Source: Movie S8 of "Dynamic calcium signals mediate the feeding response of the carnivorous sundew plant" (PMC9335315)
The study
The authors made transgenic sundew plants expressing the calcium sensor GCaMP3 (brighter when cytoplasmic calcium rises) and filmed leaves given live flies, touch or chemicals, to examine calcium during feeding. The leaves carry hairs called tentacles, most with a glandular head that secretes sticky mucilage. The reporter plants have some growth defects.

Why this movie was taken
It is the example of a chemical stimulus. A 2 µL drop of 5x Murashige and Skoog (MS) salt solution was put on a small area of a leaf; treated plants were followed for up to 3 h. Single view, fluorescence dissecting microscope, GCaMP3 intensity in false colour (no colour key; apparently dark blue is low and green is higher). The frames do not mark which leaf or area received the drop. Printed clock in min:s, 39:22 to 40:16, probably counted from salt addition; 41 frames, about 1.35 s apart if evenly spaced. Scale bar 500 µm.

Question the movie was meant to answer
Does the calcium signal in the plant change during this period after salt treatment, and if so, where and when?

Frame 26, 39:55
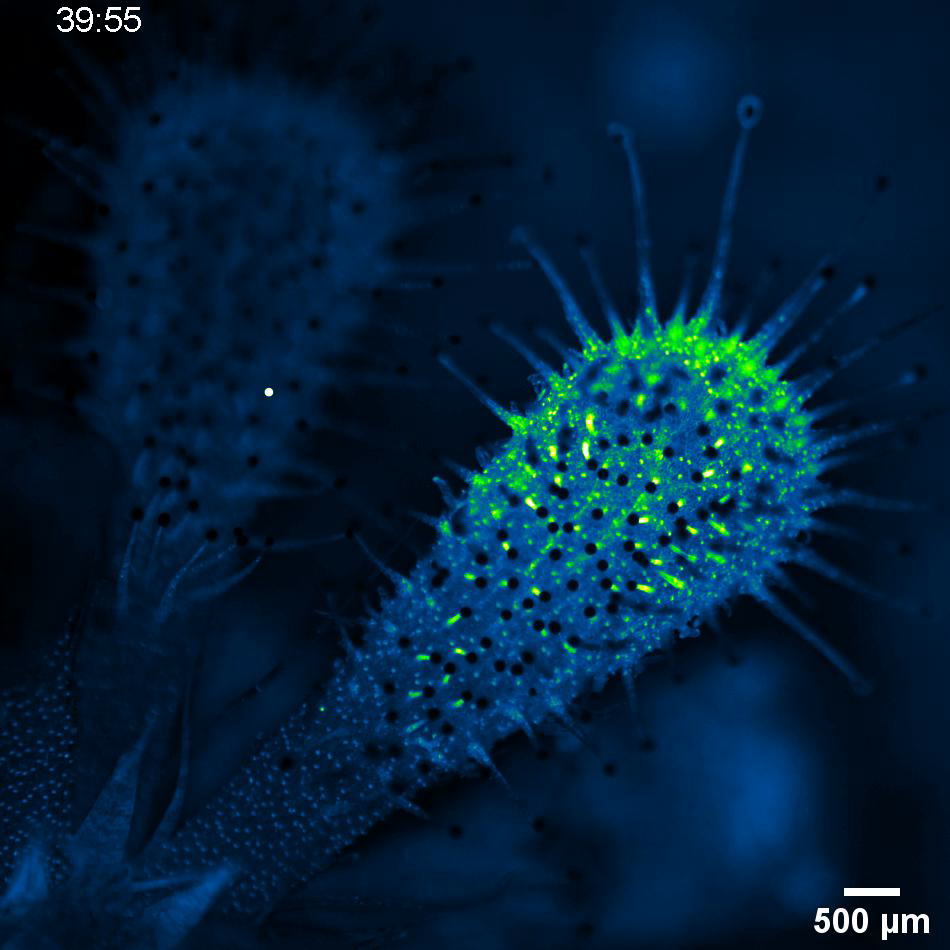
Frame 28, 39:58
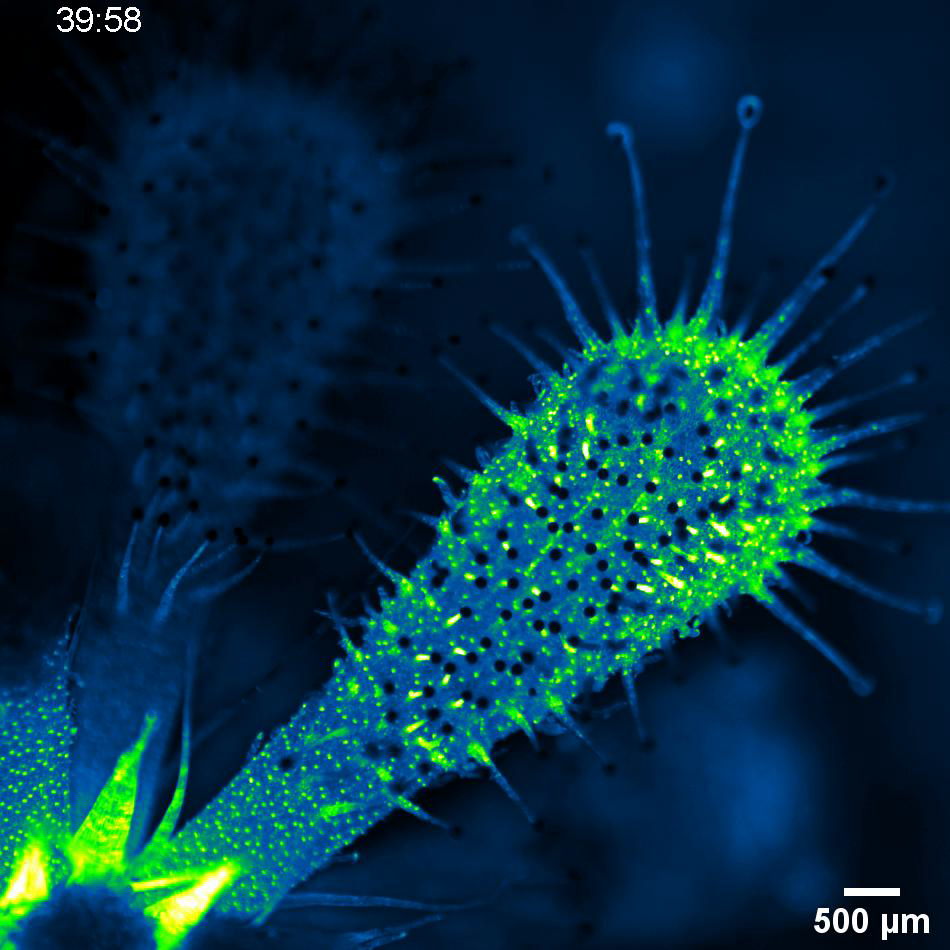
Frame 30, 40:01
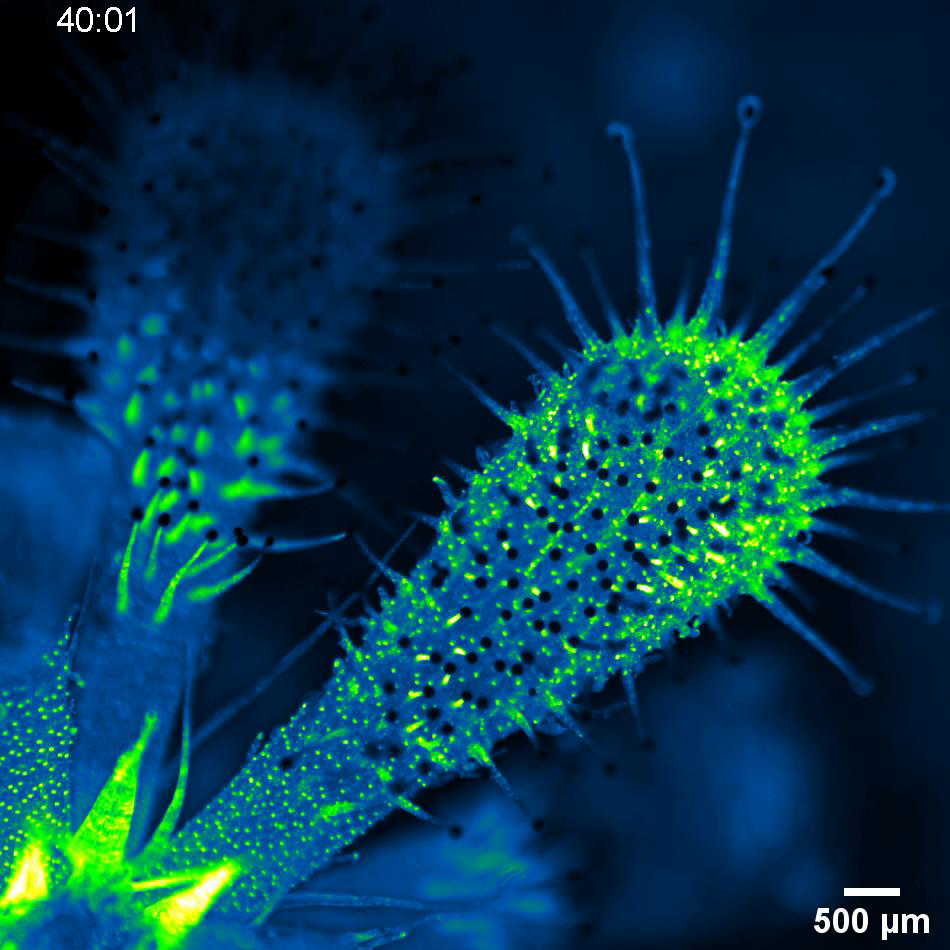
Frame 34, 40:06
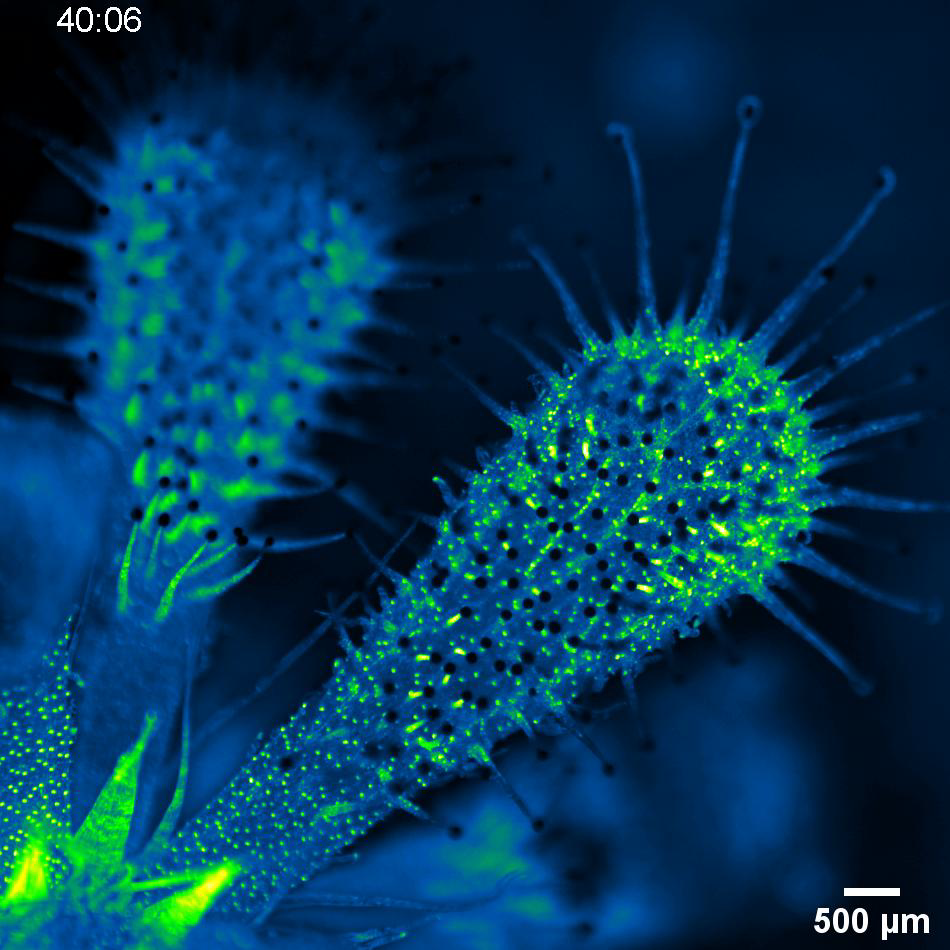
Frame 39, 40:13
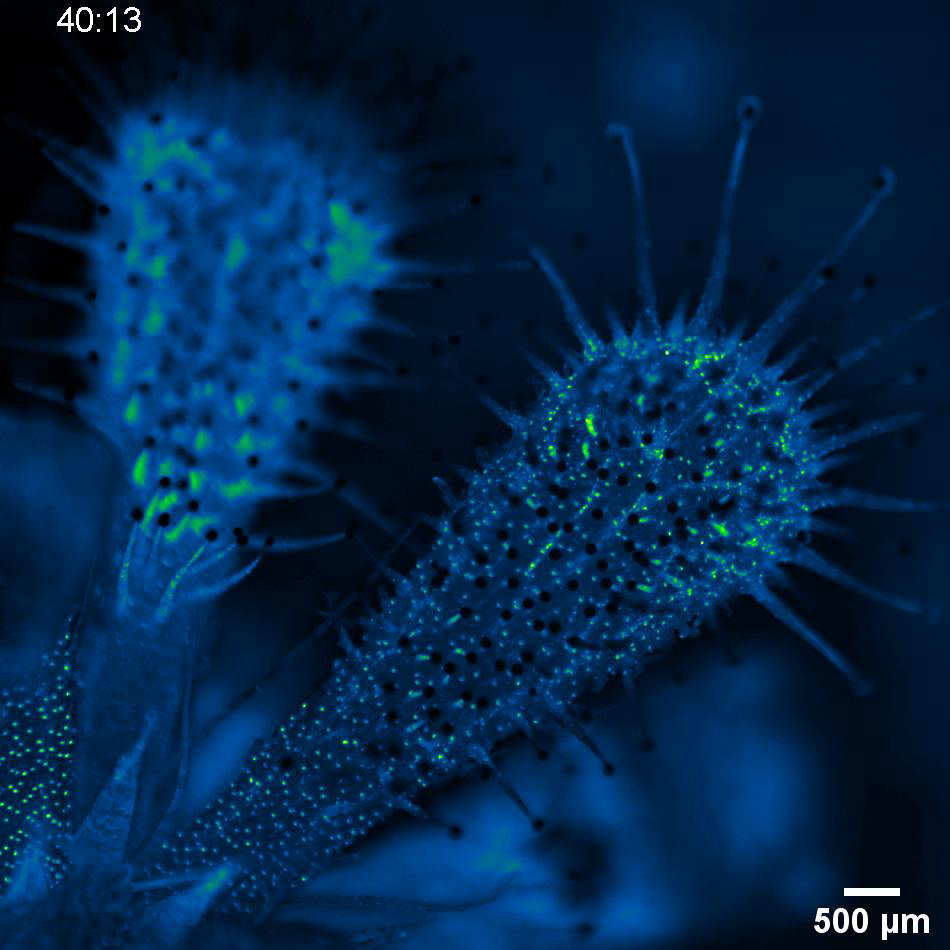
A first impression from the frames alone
The initiating patch responds weakly in its own wave and ends below its pre-wave level. Seen: during the peak the margin and opposite flank become far brighter than the initiation zone. By 40:16 most of the cluster is below the level it had built up before the wave, while a few elongated structures stay bright. Inference: the wave may reset the slow ramp by strongly activating pumps or ending the local influx. Alternatively, the patch may be partly refractory or store-depleted. If the wave resets the ramp, the patch could act as a relaxation oscillator and fire again.

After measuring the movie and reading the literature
Calcium wave switches off its own starting patch
In one salt-treated sundew leaf, the strongly brightening spots at the place where a calcium wave began ended dimmer than just before the wave (17 of 18), while bright spots elsewhere on the leaf did not (0 of 91), and the apparently weak response there is confined to tissue at the drop.

This is one wave on one leaf, with no second firing, no-wave salt control or reference dye. Cause and mechanism are therefore untested; what follows is what the pixels show.

A drop of salt solution near the tip of a sundew leaf makes a small patch of tentacles and blade brighten slowly for half a minute. Then a calcium wave bursts from that patch and crosses the plant. The first reader noted that the patch responds weakly and ends dimmer than just before the wave. The second statement holds for the strongly brightening sites; the first needs a different explanation.

Of 18 strong sites, all rising until the wave, 17 ended below their pre-wave level, but only three fell below where the movie began. Of 91 bright sites elsewhere on the leaf, none did. The raw green channel gave 16 of 19 and 1 of 149. The claim does not extend to faint sites: including them, it is 17 of 31, and 52% of ramping pixels outside the drop against 88% inside. Some of the faint ones may be hidden by the remaining tail of the wave, but that is not shown. Picking bright spots does not explain the fall: sites chosen earlier, at frames 11-13, gave 16 of 17. Over equal windows, 12% of elevated pixels fell before the wave and 75% after it. Registration agrees to 0.1 pixel.

The weak response is tied to the drop. The paper's Fig. 1G outlines it over this patch. There the wave adds about 26 units, against 42-79 in same-size regions elsewhere. Pixels under it that never ramped are about as weak, while ramped pixels outside respond near normally (green channel). Exhaustion caused by the ramp would predict the reverse. Veiling and blur are visible, but a veil cannot by itself halve an increment, and low values begin slightly outside my ellipse. Local salt damage is as likely.

Two of the three structures that stay bright never ramped.

My reading, inferred, is that launching the wave ends the strong part of the local rise. Activated pumps or closed influx would both fit. In the Venus flytrap, seed calcium below threshold gives way to a self-propagating wave, so the scheme is known; what is left as new is the reversal of a chemical ramp at its origin.

The source text, Fig. 1, Fig. 2 and the SI do not report it. Movie S7 is compatible but confounded. An oscillator remains untested: the clip ends while sites are still falling.

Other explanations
1. Natural end of tentacle transients that happens to coincide. For: a few sites dimmed unaided, e.g. (621,397) from 45 to 37, and 1-2 of 17 were already falling by more than 3 before the wave. Against: 18 of 18 strong sites rising until the wave; 12% against 75% falling in equal windows. About 20%.

2. Refractory or store-depleted patch. For: small increment. Against: non-ramping tissue in the drop is as weak, ramping tissue outside is near normal. About 15% as main cause of the weak response. Salt-driven depletion throughout the drop area, ramping or not, is not excluded.

3. Optical veil, scatter and blur by the drop. For: veiled gland heads (9-15 units against 3-4), blurred view, drop outline. Against: blur conserves area means and a constant veil does not shrink an increment; low increments start slightly left of the ellipse. About 35% as main cause. Local salt damage or turgor loss: about 35%.

4. Drift, refocus or drop movement. Against: 0.1 px registration, similar gland contrast. About 5%.

5. pH or reporter change. Not excluded with single-wavelength GCaMP3. About 10-15%.

6. Relaxation oscillator that fires again. Untested: the movie ends while sites still fall. About 8%. The paper's "one or more" waves per leaf permits repeat firing but does not show this mechanism.

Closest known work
Nearest: PMC8857258 (Venus flytrap, GCaMP6f; opened at selected passages). Same: local seed calcium below threshold, then a self-propagating wave, then return to baseline, with plasma membrane pumps invoked. Differs: touch in a trigger hair, seconds; no chemical ramp over tens of seconds and no origin falling below its pre-wave level in the passages read. Its wounded tissue decays slowly, the opposite of this patch. Left as new: the strong sites of a salt-driven ramp reversing at the wave they launch.

PMC9335315 (source, opened): same movie and wave; does not describe ramp, reset or origin amplitude.

PMC9586480 (Arabidopsis, opened at passages): 200 mM NaCl droplet triggers local waves, and distal waves on cut cotyledons; no origin reset in passages read.

PMC3927637 (Arabidopsis, opened at passages): root salt gives leaf peaks then a slow wave; different scale.

PMC5853299 (ACA8, opened at passages): calmodulin-activated pump shapes wound transients and resting level; mechanism plausible, not shown here.

PMC10181276 (Drosera capensis, opened at passages): ammonium gives long depolarisation and more action potentials; cites a personal communication of a calcium wave after a water drop. Electrical, no imaging.

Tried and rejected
- Ramp-induced refractoriness as main cause: rejected by ramped against non-ramped pixels inside and outside the drop, in inverted colour and in raw green.
- Bright-spot selection (regression to the mean): tested with far bright sites and with sites chosen at f11-13; does not explain the fall.
- Colour-table inversion error: green channel gives the same pattern.
- Drift, focus, background: too small.
- Natural turnover: equal windows.
- Universal reset claim: rejected; with weak sites it is 17 of 31.
- A sharpness metric did not isolate the drop (0.20 against 0.24-0.30).
- S7 repeat: confounded. S6 touched tentacles level off at about 35-41.
- Last line of a check failed and is not used.
- Searches on refractory waves, oscillation models and slow rises before waves gave no match.

